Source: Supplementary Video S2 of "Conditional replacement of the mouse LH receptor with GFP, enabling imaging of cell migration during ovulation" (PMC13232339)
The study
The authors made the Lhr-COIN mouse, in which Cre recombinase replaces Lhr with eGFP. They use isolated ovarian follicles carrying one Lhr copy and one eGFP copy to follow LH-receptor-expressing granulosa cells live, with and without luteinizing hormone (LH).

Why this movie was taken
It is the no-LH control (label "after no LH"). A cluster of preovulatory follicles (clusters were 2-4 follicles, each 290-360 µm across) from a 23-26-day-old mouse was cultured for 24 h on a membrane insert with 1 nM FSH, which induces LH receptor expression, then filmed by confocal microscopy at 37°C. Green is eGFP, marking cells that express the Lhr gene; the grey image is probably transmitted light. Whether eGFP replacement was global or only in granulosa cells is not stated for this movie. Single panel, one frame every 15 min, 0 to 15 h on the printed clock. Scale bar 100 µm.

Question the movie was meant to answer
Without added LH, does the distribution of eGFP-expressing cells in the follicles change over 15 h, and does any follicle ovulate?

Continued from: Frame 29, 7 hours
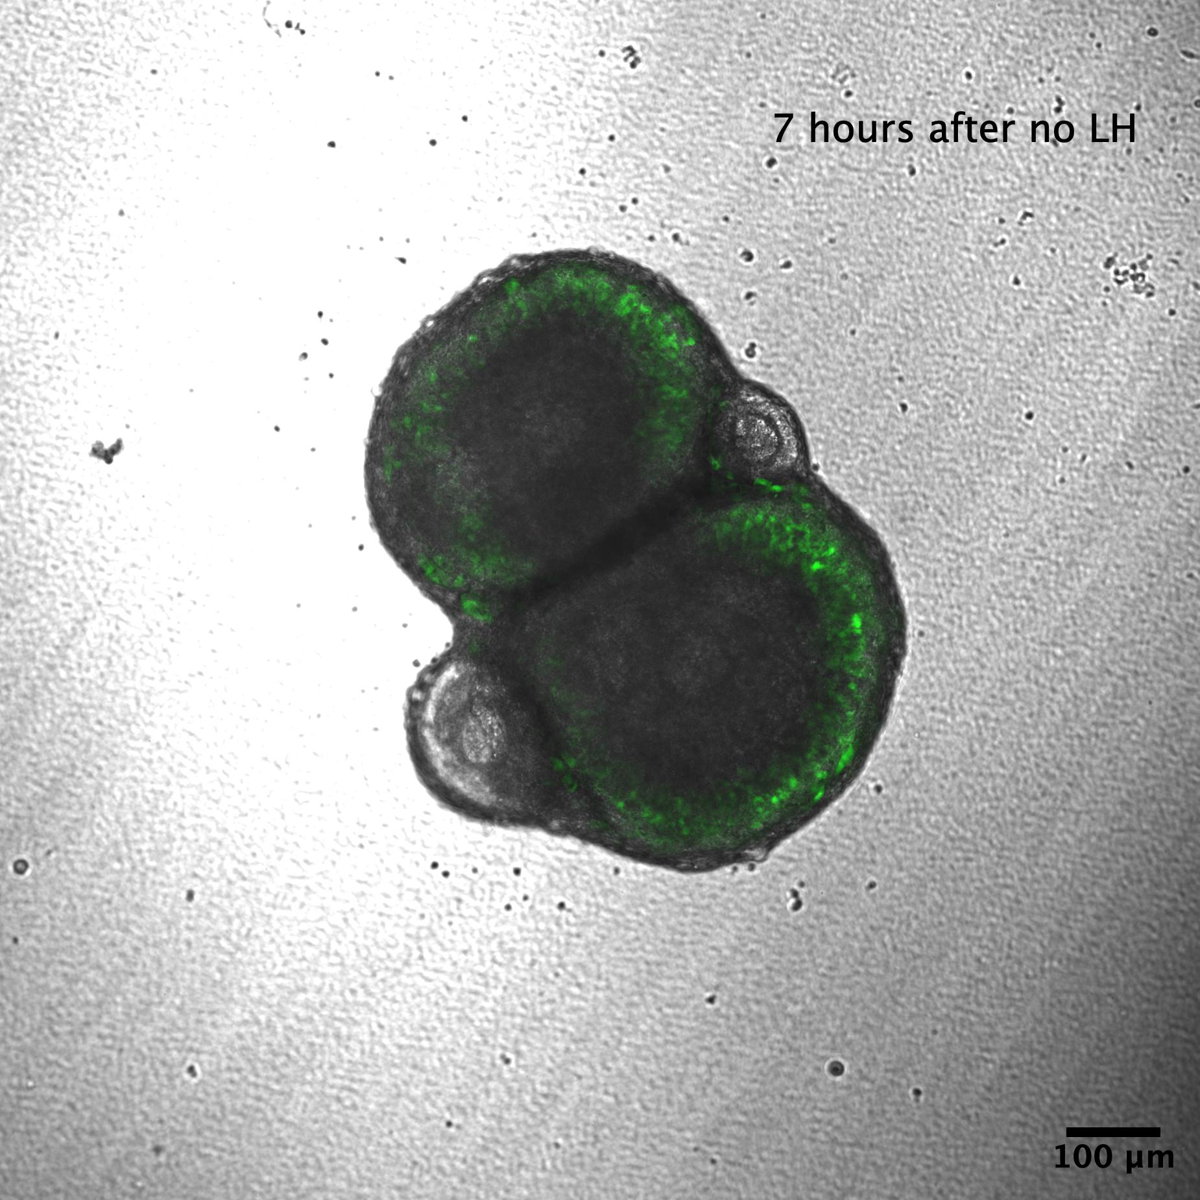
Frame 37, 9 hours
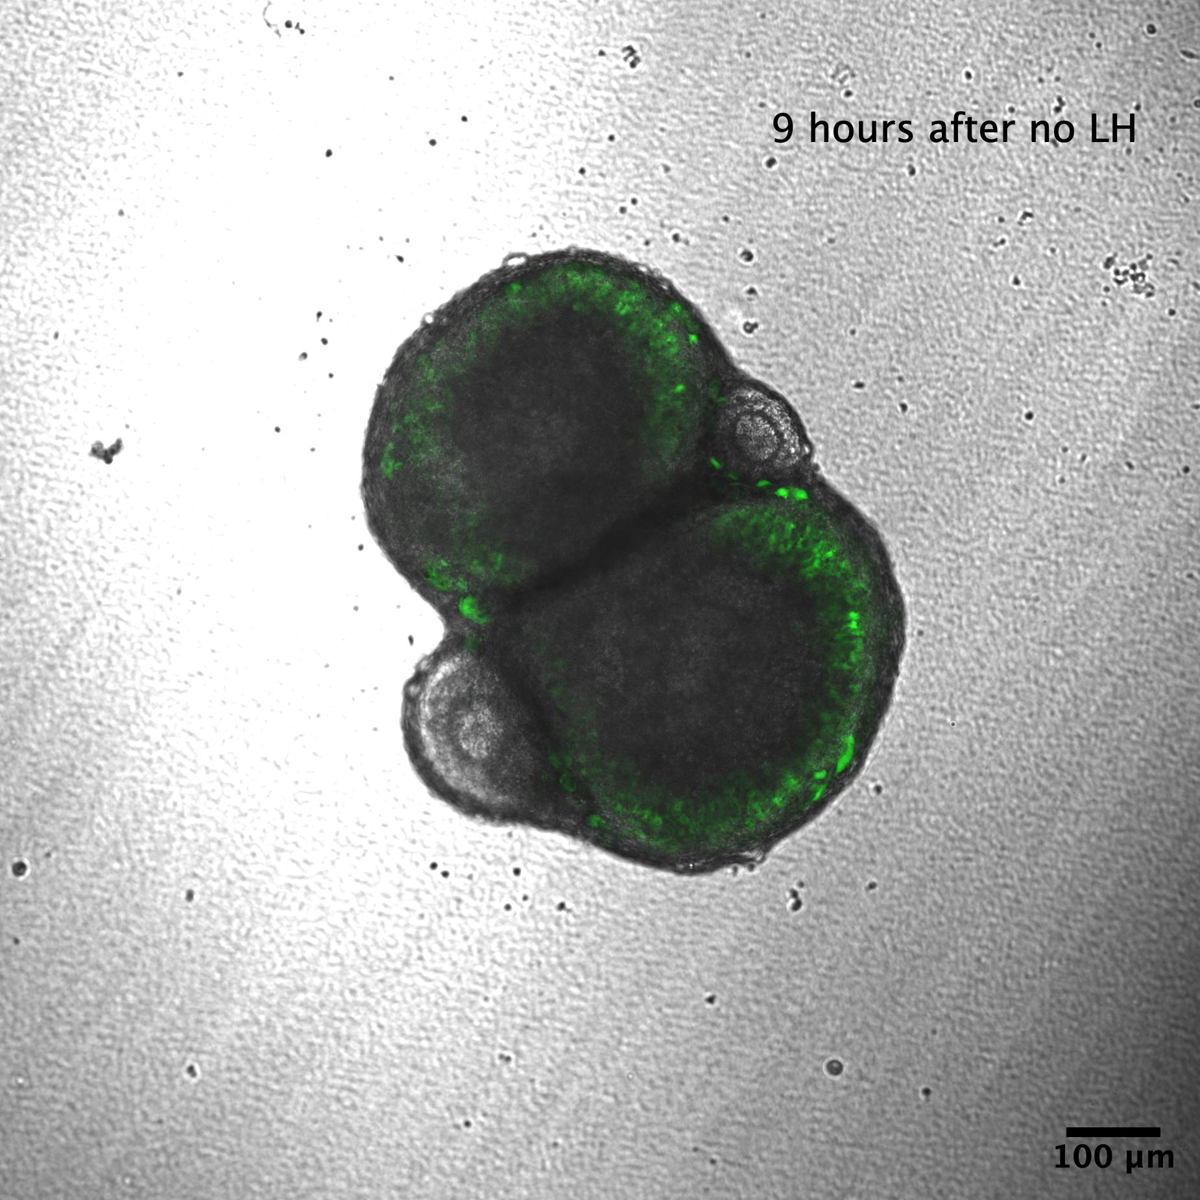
The Lhr-expressing granulosa cells hold the outer mural wall through 9 hours, and both large follicles remain closed. In the lower follicle, the inner edge of the eGFP band stays the same distance from the wall and its brightest granulosa cells largely keep their places. From other work, LH moves receptor-expressing cell bodies progressively deeper in the mural layer. In the LH-treated cluster of the same study, follicles have swollen by this time but the band as a whole is only about to spread inward, so the decisive comparison is just beginning.

Outside the mural bands, probable theca or interstitial cells keep brightening. Those beside the smallest follicle thicken from streaks into plumper bodies, the group in the opposite cleft becomes distinctly brighter, flat bodies along the lower follicle's far outer margin stand out, and a ring-shaped cell with a dark centre, perhaps its nucleus, appears at the upper follicle's outer margin. These cells may be accumulating eGFP or changing shape, although continued settling could simply centre them in the section. The plump outlines beside the smallest follicle weaken flattened shape there as evidence for theca; their position outside the band remains the better clue. The lower follicle's presumed oocyte becomes harder to discern, probably as the focus shifts.

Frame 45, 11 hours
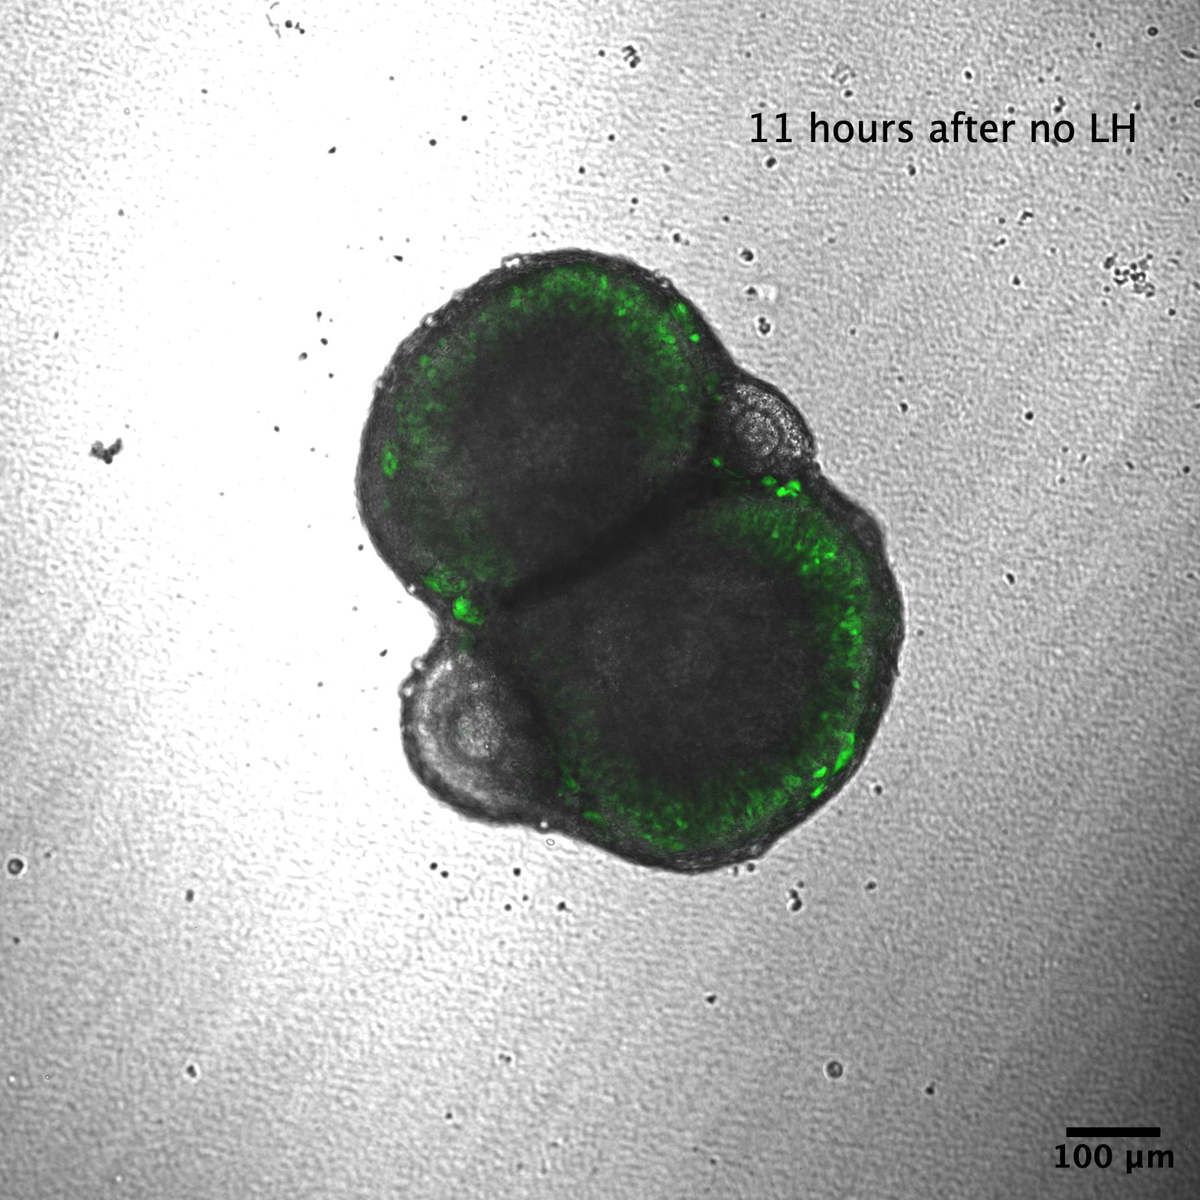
The Lhr-expressing granulosa cells remain in the outer mural wall at 11 hours, and their eGFP, after dimming for hours, has levelled off. In the lower follicle, the radially striped band still ends at about the same distance from the wall, and no stream of cells enters the interior. This now separates the control from the LH response: in the LH-treated cluster of the same study, eGFP-positive cells have spread well into the follicle by 11 hours, and the first rupture follows about an hour later. Here neither large follicle shows clear wall thinning or release of a cumulus-oocyte complex. FSH priming has left these follicles without a visible ovulatory response.

The eGFP-positive cells beside the smallest follicle change from a fairly smooth, plump body into several rounded lobes. These probable theca or interstitial cells may be rounding or separating, though overlapping cells could simply be resolving at a different depth; division is not evident. The nearby outer rim of the lower follicle bulges by only a few micrometres, probably through local relaxation or remodelling of the theca. Because the granulosa band beneath stays continuous, this does not look like the start of rupture. Faint speckle returns over the oocyte of the larger small follicle, as at the start, which suggests that the optical section is again cutting through it.

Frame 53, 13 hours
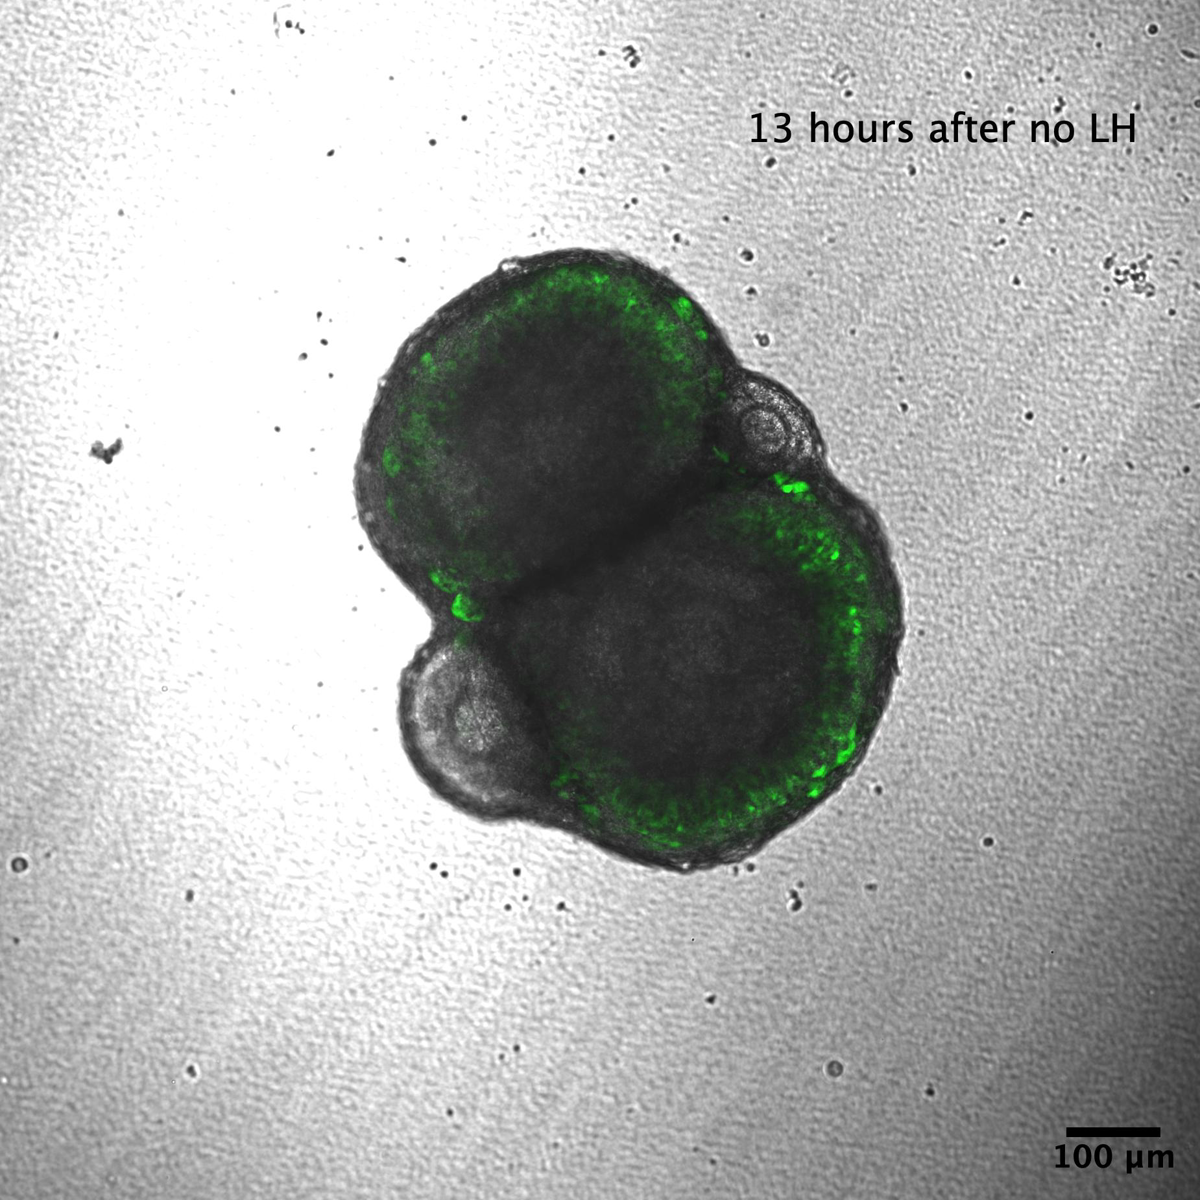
The Lhr-expressing granulosa cells pass the roughly 12-hour point, when ovulation would be expected after LH, still in the outer mural wall, and neither large follicle ruptures. In the lower follicle, the eGFP band keeps its depth and several bright cells hold their places near the wall, while the interior stays free of clear signal. The band is slightly brighter than at 11 hours, so the earlier dimming was not a one-way loss of Lhr-expressing cells. The speckle over the small follicle's oocyte persists, so a returning section depth could explain the gain, though new eGFP cannot be excluded. The follicles thus show neither inward cell movement nor the wall breakdown needed to release an oocyte.

The bulge on the lower follicle beside its smallest neighbour has hardly grown and has not opened, which further argues against early rupture. The probable theca or interstitial cells there pack closely but still form distinct lobes, so they are probably several neighbouring cells rather than one body. Fewer rounded bumps show along the upper follicle and the larger small one; surface cells may have flattened or detached, or simply left the focal plane as the tissue settles.

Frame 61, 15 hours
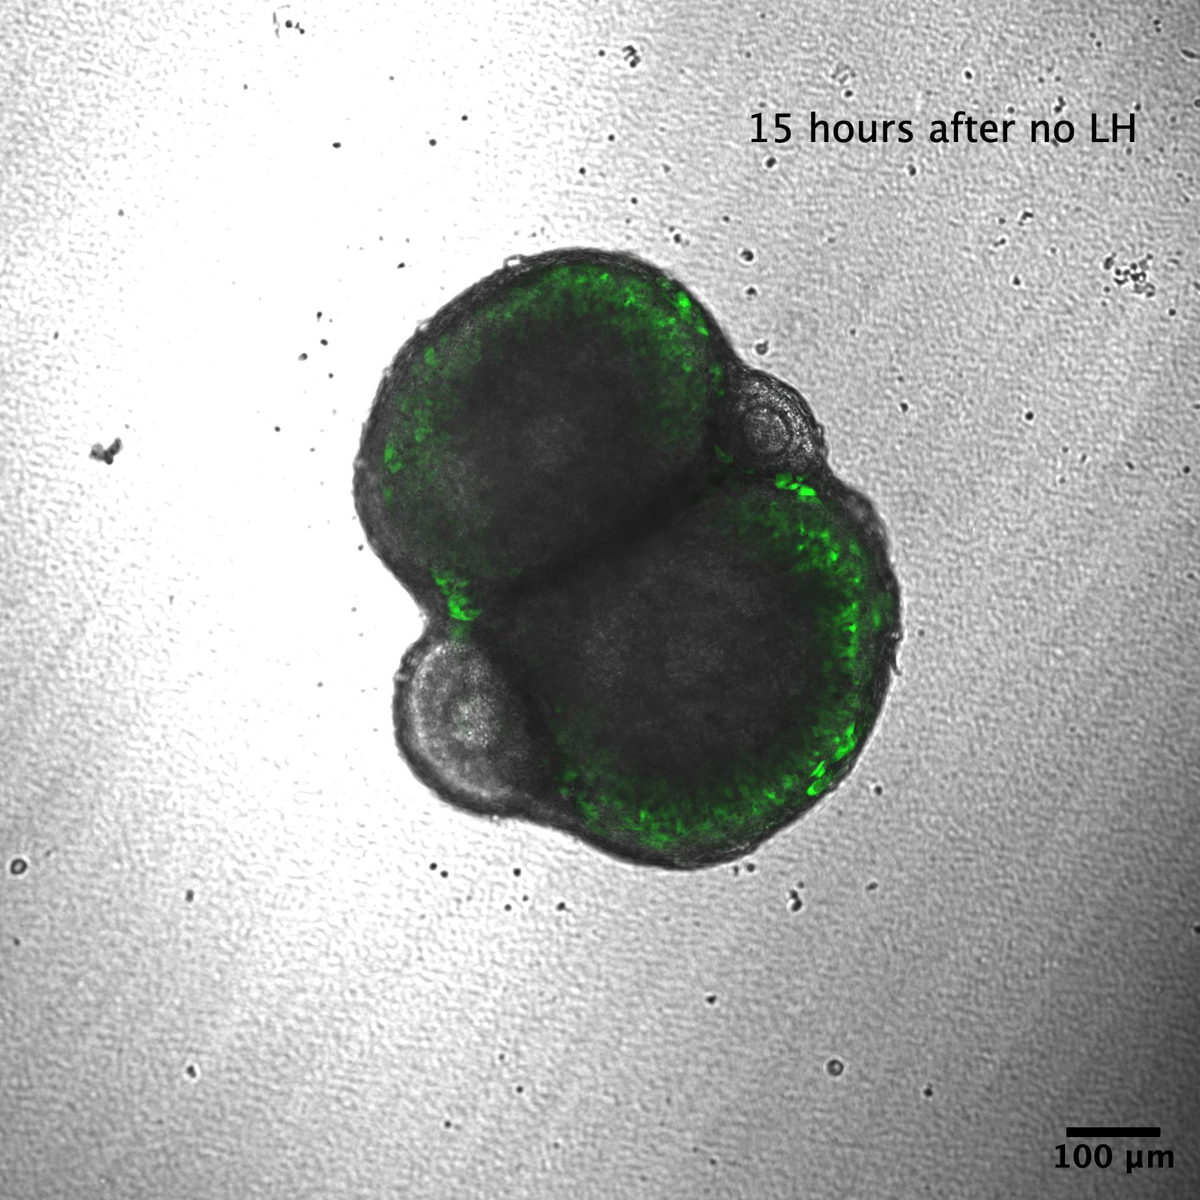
The Lhr-expressing granulosa cells end the 15 hours where they began, in the outer mural wall, and neither large follicle has ovulated. The lower follicle's eGFP band still lies within about 65 µm of the outer surface, around a signal-free interior. Faint rounded structures remain near the centres of both large follicles, consistent with retained cumulus-enclosed oocytes. By this time two follicles in the study's LH-treated cluster have ruptured and their eGFP-positive cells lie deep inside, so that inward movement and rupture are not simply effects of time in culture. FSH-primed cells keep their eGFP without LH, but its persistence cannot show that FSH is what sustains Lhr expression, and one optical section could miss small movements.

Beside the smallest follicle, the probable theca or interstitial lobes separate more clearly into individual bodies. The group in the opposite cleft also becomes more fragmented. At the lower follicle's far outer margin, one bright body opens into a ring around a dark centre, probably a cell cut through its nucleus. Rounding, local rearrangement or a slightly shifted section could explain all three. Faint eGFP outside the lower follicle's main band probably comes from theca or a tilted section, and the wall there stays closed.

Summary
FSH primes the mural granulosa cells of preovulatory follicles to express Lhr. From other work, LH then acts on these outer cells, raising cAMP first there and then inward to the oocyte (PMC12704752), restarting meiosis, moving receptor-expressing cells inward and opening the follicle wall. This cluster received no LH. At 0 hours, Lhr-expressing cells form a patchy peripheral band in both large follicles, around interiors without clear eGFP. Between 0 and 1 hour the tissue settles, so the optical section probably cuts different cells. The band then stays peripheral to 15 hours. In the lower follicle, 90% of its signal stays within about 65-70 µm of the outer surface, while its brightness falls by about a fifth from 1 to 9 hours and partly recovers by 15 hours. Outside the bands, probable theca or interstitial cells brighten from about 5 hours onward beside the smallest follicle, in the opposite cleft and along the outer margins of both large follicles. That cleft also becomes shallower as the neighbouring follicles draw together. Both large follicles remain closed. FSH-primed cells thus keep their eGFP and their place without entering the ovulatory programme.

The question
Without LH, Lhr-expressing cells show no net inward movement over 15 hours, and neither large follicle ovulates. The movie answers the ovulation part clearly for this cluster: both walls are closed at 11 and 15 hours, and no cumulus-oocyte complex emerges. It answers the distribution part well for the lower follicle and less surely for the upper one, because tissue shift, patchy signal and a single optical plane could hide small movements. The study's LH-treated cluster gives the comparison. In its follicle to the right of centre, half of the signal lay within about 45 µm of the outer surface at the start and 84 µm at 12 hours. Most of that spread came after 9 hours, and two follicles ruptured between about 12 and 14 hours. The early hours of this control therefore say little, and the later hours carry the result. One cluster of each kind cannot show how typical this is.

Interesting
First, cells just outside the mural bands brighten between about 5 and 11 hours while the granulosa band dims. Flat bodies appear at the lower follicle's far margin, a ring-shaped cell at the upper follicle's margin, and plump groups beside the smallest follicle and in the opposite cleft. They may be theca or interstitial cells raising Lhr expression, or cells brought into the section. Their position is fairly certain, but their identity and change are not. If they are theca, eGFP replacement in this animal was not limited to granulosa cells. Z-stacks, CYP17A1 staining and granulosa-specific Cre would test this.

Second, the granulosa band dims and then partly recovers. Faint speckle over a small follicle's oocyte disappears and returns during the same movie, so a changing section depth is the simplest explanation, but slow changes in Lhr expression remain possible and long-lived eGFP would hide fast ones. Repeated z-stacks and Lhr RNA staining would separate these.

Third, the band is weak where the large follicles abut. Contact might limit FSH or oxygen access, but light loss is at least as likely. Sectioning fixed clusters, and comparing them with single follicles, would separate these.

